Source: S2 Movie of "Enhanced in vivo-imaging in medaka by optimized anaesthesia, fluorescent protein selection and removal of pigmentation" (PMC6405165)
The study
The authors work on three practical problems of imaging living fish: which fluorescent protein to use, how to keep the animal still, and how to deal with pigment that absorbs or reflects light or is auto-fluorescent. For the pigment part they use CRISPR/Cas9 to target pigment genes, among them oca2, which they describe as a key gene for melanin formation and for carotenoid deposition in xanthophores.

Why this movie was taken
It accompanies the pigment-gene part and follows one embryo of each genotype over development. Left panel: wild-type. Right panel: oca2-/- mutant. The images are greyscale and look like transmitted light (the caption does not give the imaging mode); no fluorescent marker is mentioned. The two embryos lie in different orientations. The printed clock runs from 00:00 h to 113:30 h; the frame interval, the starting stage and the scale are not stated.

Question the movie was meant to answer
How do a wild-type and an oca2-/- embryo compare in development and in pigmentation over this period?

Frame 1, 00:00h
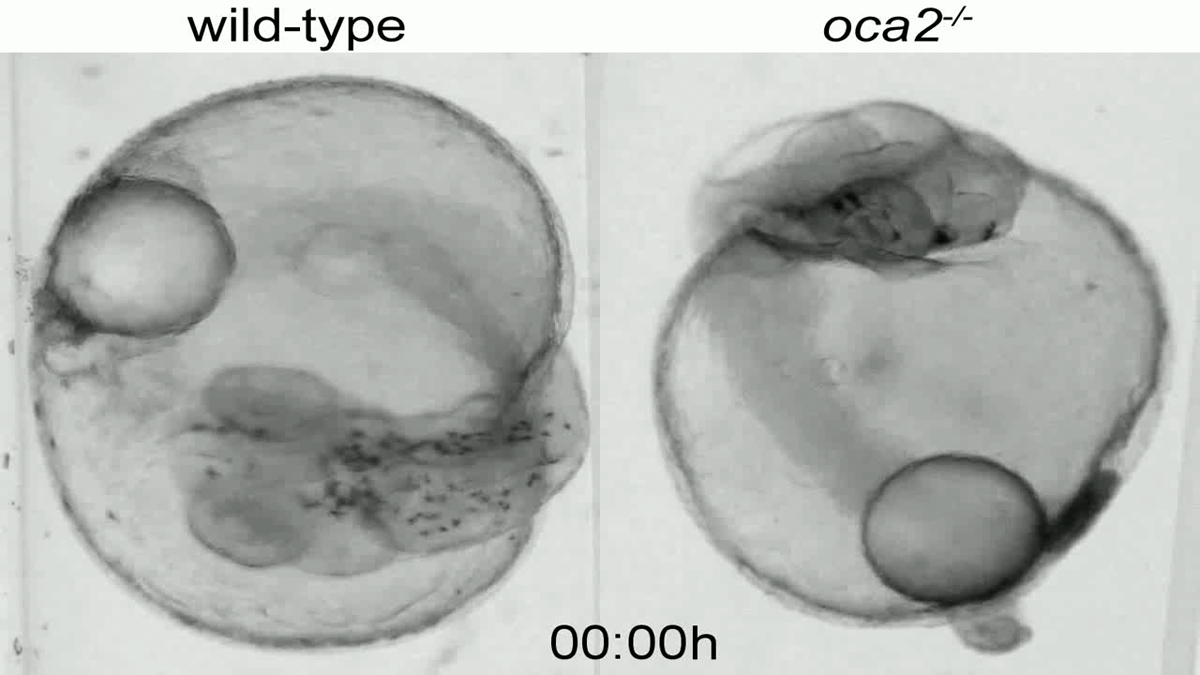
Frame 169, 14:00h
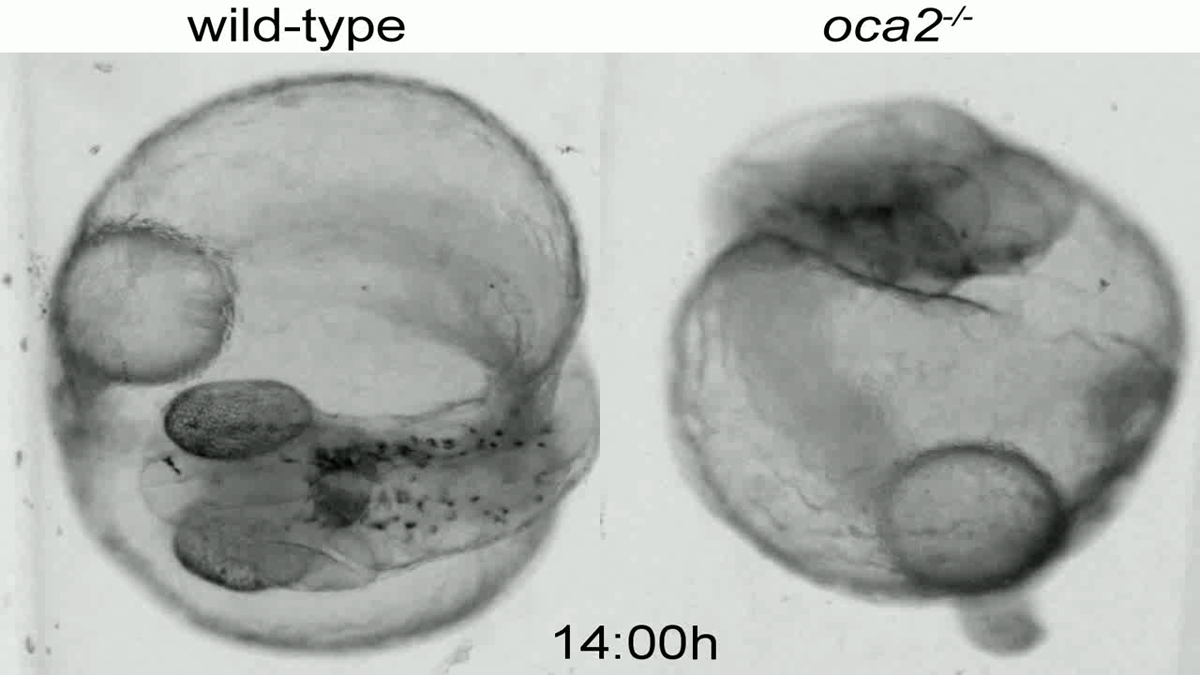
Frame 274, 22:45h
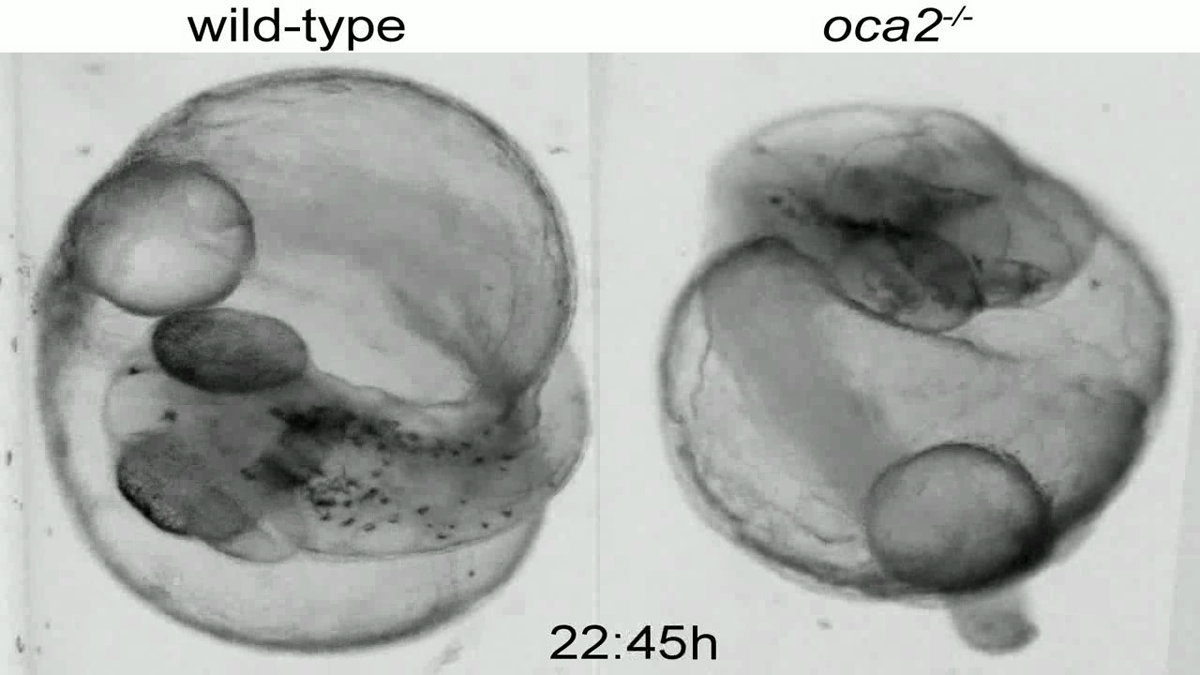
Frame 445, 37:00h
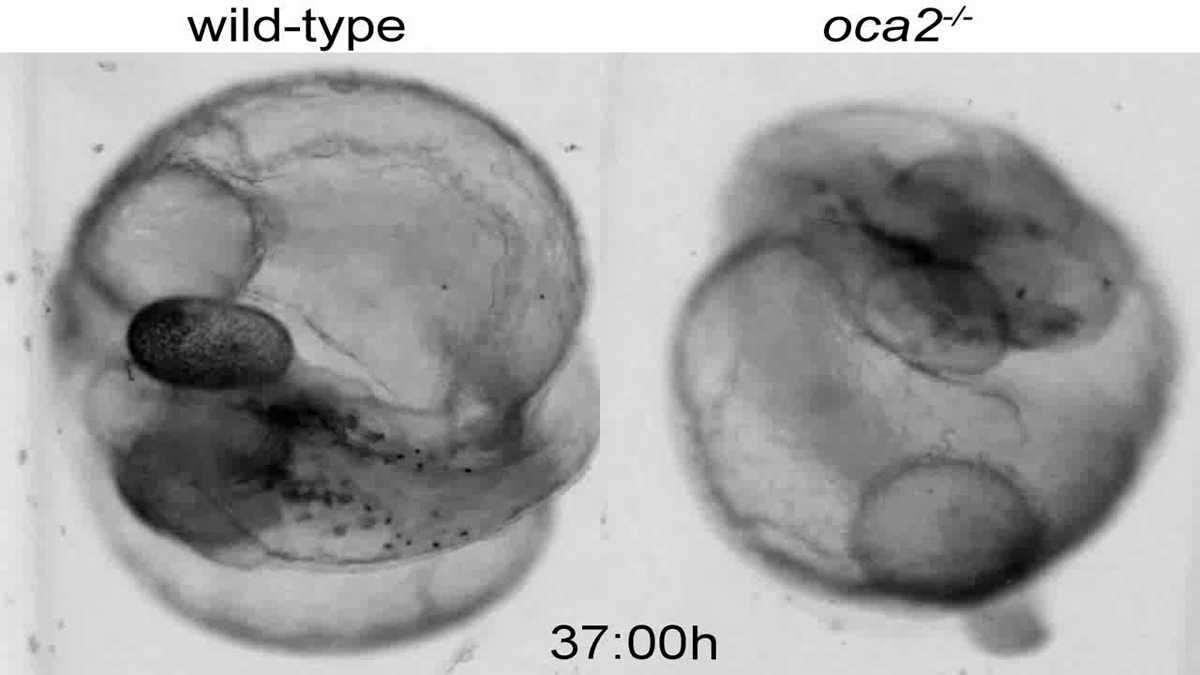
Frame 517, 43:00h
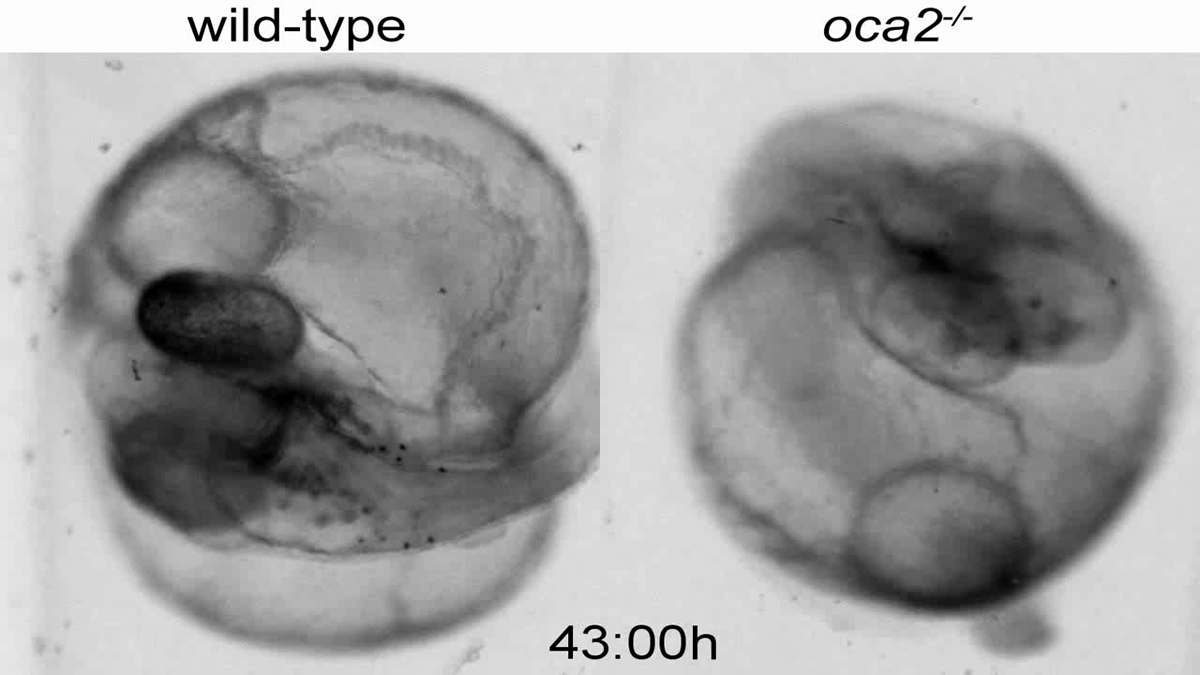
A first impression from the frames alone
Very dark, branched cells persist in the oca2-/- head throughout. Frames: dark cells are present near the mutant eye at 00:00h, are sharp and branched at 43:15h, form a branching line at 89:30-98:15h, and look clumped by 113:30h, while the eye cup stays translucent. They survive every refocus, so they are not a blur artefact. Knowledge: leucophores scatter light and look dark in transmission, and oca2 loss is not expected to remove them. Inference: removing melanin through oca2 leaves a second optical obstacle over the brain. The alternative is residual melanin in neural-crest cells but not in the retinal epithelium, which would be a lineage difference worth knowing.

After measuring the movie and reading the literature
Dark head cells in albino medaka: probably leucophores
Dark cells do remain in the head of the one oca2 mutant medaka embryo filmed, and they are probably ordinary leucophores, a pigment cell this gene is not expected to remove, but the greyscale movie cannot prove which cell type they are.

No test that decides cell type can be run: the movie is greyscale, with one embryo per genotype, no reflected light, no marker and no leucophore mutant. What follows separates what is seen from what is inferred.

Seen: the oca2 mutant's head contains dark bodies, some branched, in 6 of 6 better-focused frames checked. They are darker than the eye: at 43:15 h cells pass 0.17-0.26 of the light and the eye 0.50; at 89:30 h the line of cells passes 0.09 and the eye 0.41.

The wording is too strong in places. 'Throughout' is interpolated: the dark area falls to 0 before 89:30 h and returns on refocus, and no cell can be followed between planes. Only 0-3 spots per frame are clearly branched by shape. Some counted points are vessel edges or otolith-like dots.

The bodies are not special to the mutant. The wild type has 35 dark spots behind its eyes at 00:00 h, while its eye is still pale. Medaka leucophores appear early and in the head: a ventral group by 18-19 somites and a dorsal group at 3.5-4 days. They are orange and autofluorescent, and similar killifish cells look brown in transmitted light and outlast loss of melanin. In medaka oca2 removes melanophore and xanthophore colour, while leucophores need another gene. I therefore put leucophores at about 75%.

Evidence against matters. Wild-type spots darken as the eye melanises, their ratio to surroundings falling from 0.65 to 0.48. Some may thus be melanophores, and the wild type is not a clean control. Mutant spots at 00:00 h are darker still (0.21 against 0.38). One paper calls the medaka oca2 melanophore defect milder than tyrosinase, and the original oca2 paper could not be opened. Residual melanin gets about 12% in all, and the lineage-specific reading 10%. In its disfavour, mutant spot contrast is flat, 0.50-0.52 from frame 1 to 667, though across different planes.

The source paper has the principle but not the detail. It targets leucophores separately and warns that they disturb imaging. Its one stage-36 spooky head has dark specks beside clear eyes, and S3 shows stellate cells bright in both channels, although injected fluorophores confound that. The dark cells in S2 are not mentioned.

Conclusion: a real feature in one embryo, probably an expected cell type. That an oca2 mutant is not free of optical obstacles over the brain already follows from the paper's multi-gene strategy and from PMC3755918. Low interest.

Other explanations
1. Residual melanin in crest melanophores but not in the retinal epithelium (about 12%). For: the cells are very dark; wild-type spots darken alongside eye melanin; PMC9526055 calls the medaka oca2 melanophore defect milder than tyrosinase. Against: in the mutant, spot darkness in focused frames is flat from the start (local ratio 0.50, 0.51, 0.52, 0.50 at frames 1-667, then 0.69, 0.61), not a progressive build-up; wild-type spots precede eye melanin. Mutant planes differ, so this is weak. Needs a melanin stain: not possible.
2. Incomplete or mosaic knockout (about 4%). For: F0 efficiency 12-77% and the injected 'oca2' embryo in Fig 5C keeps a dark eye. Against: the movie is labelled oca2-/- and its eye stays pale. Genotype of this embryo not shown.
3. Iridophores (about 5%, late contribution). For: oca2-/- keeps pnp4a; S4 belly silvery. Against: cells present at 00:00 h.
4. Blur, tissue overlap, otoliths, vessels (about 4% as the complete explanation; certainly part of the counts). Against: sharp edges return at refocus.

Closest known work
Nearest, opened: PMC3755918: medaka oca2 (i-3) removes melanophore and xanthophore colour, while leucophores need lf. Same principle; differs in having no embryo time-lapse in transmitted light. Left as new: only that such dark bodies can be seen in one filmed oca2-/- head, which is expected.
Also opened: PMC3974636, position and timing of medaka leucophores, sox5 mutants not oca2; PMC7593555, brown in transmitted light and PTU-resistant, killifish; PMC9526055, hps1 albino medaka keep leucophores in adult skin, oca2 defect called milder than tyrosinase; PMC10617610, orange leucophores, dark field; PMC6405165 (source).
Not available: PMC1448775 (Fukamachi 2004, per the reference list) and PMC4034200 (number from memory, identity not verified). So the original oca2 description of residual melanin is unchecked.

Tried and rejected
Spot counts as cell numbers: rejected, they follow focus (0 at frame 1072, 14 at 1075) and include vessel and edge points. Darkest 0.5% of the panel: rejected, crop may touch the printed clock. Minimum transmission as a melanin test: rejected, display scaling unknown and overlapping tissue reaches 0.0. Wild-type spots as a melanin-free control: weakened, they darken with time. Tracking one cell over 113 h: not possible, planes change at about 22:45, 43:15 and 89:30. Rounding-up as identity test: S3 branched cells round up by frame 3, about 2 h, but no such motion was established in S2.

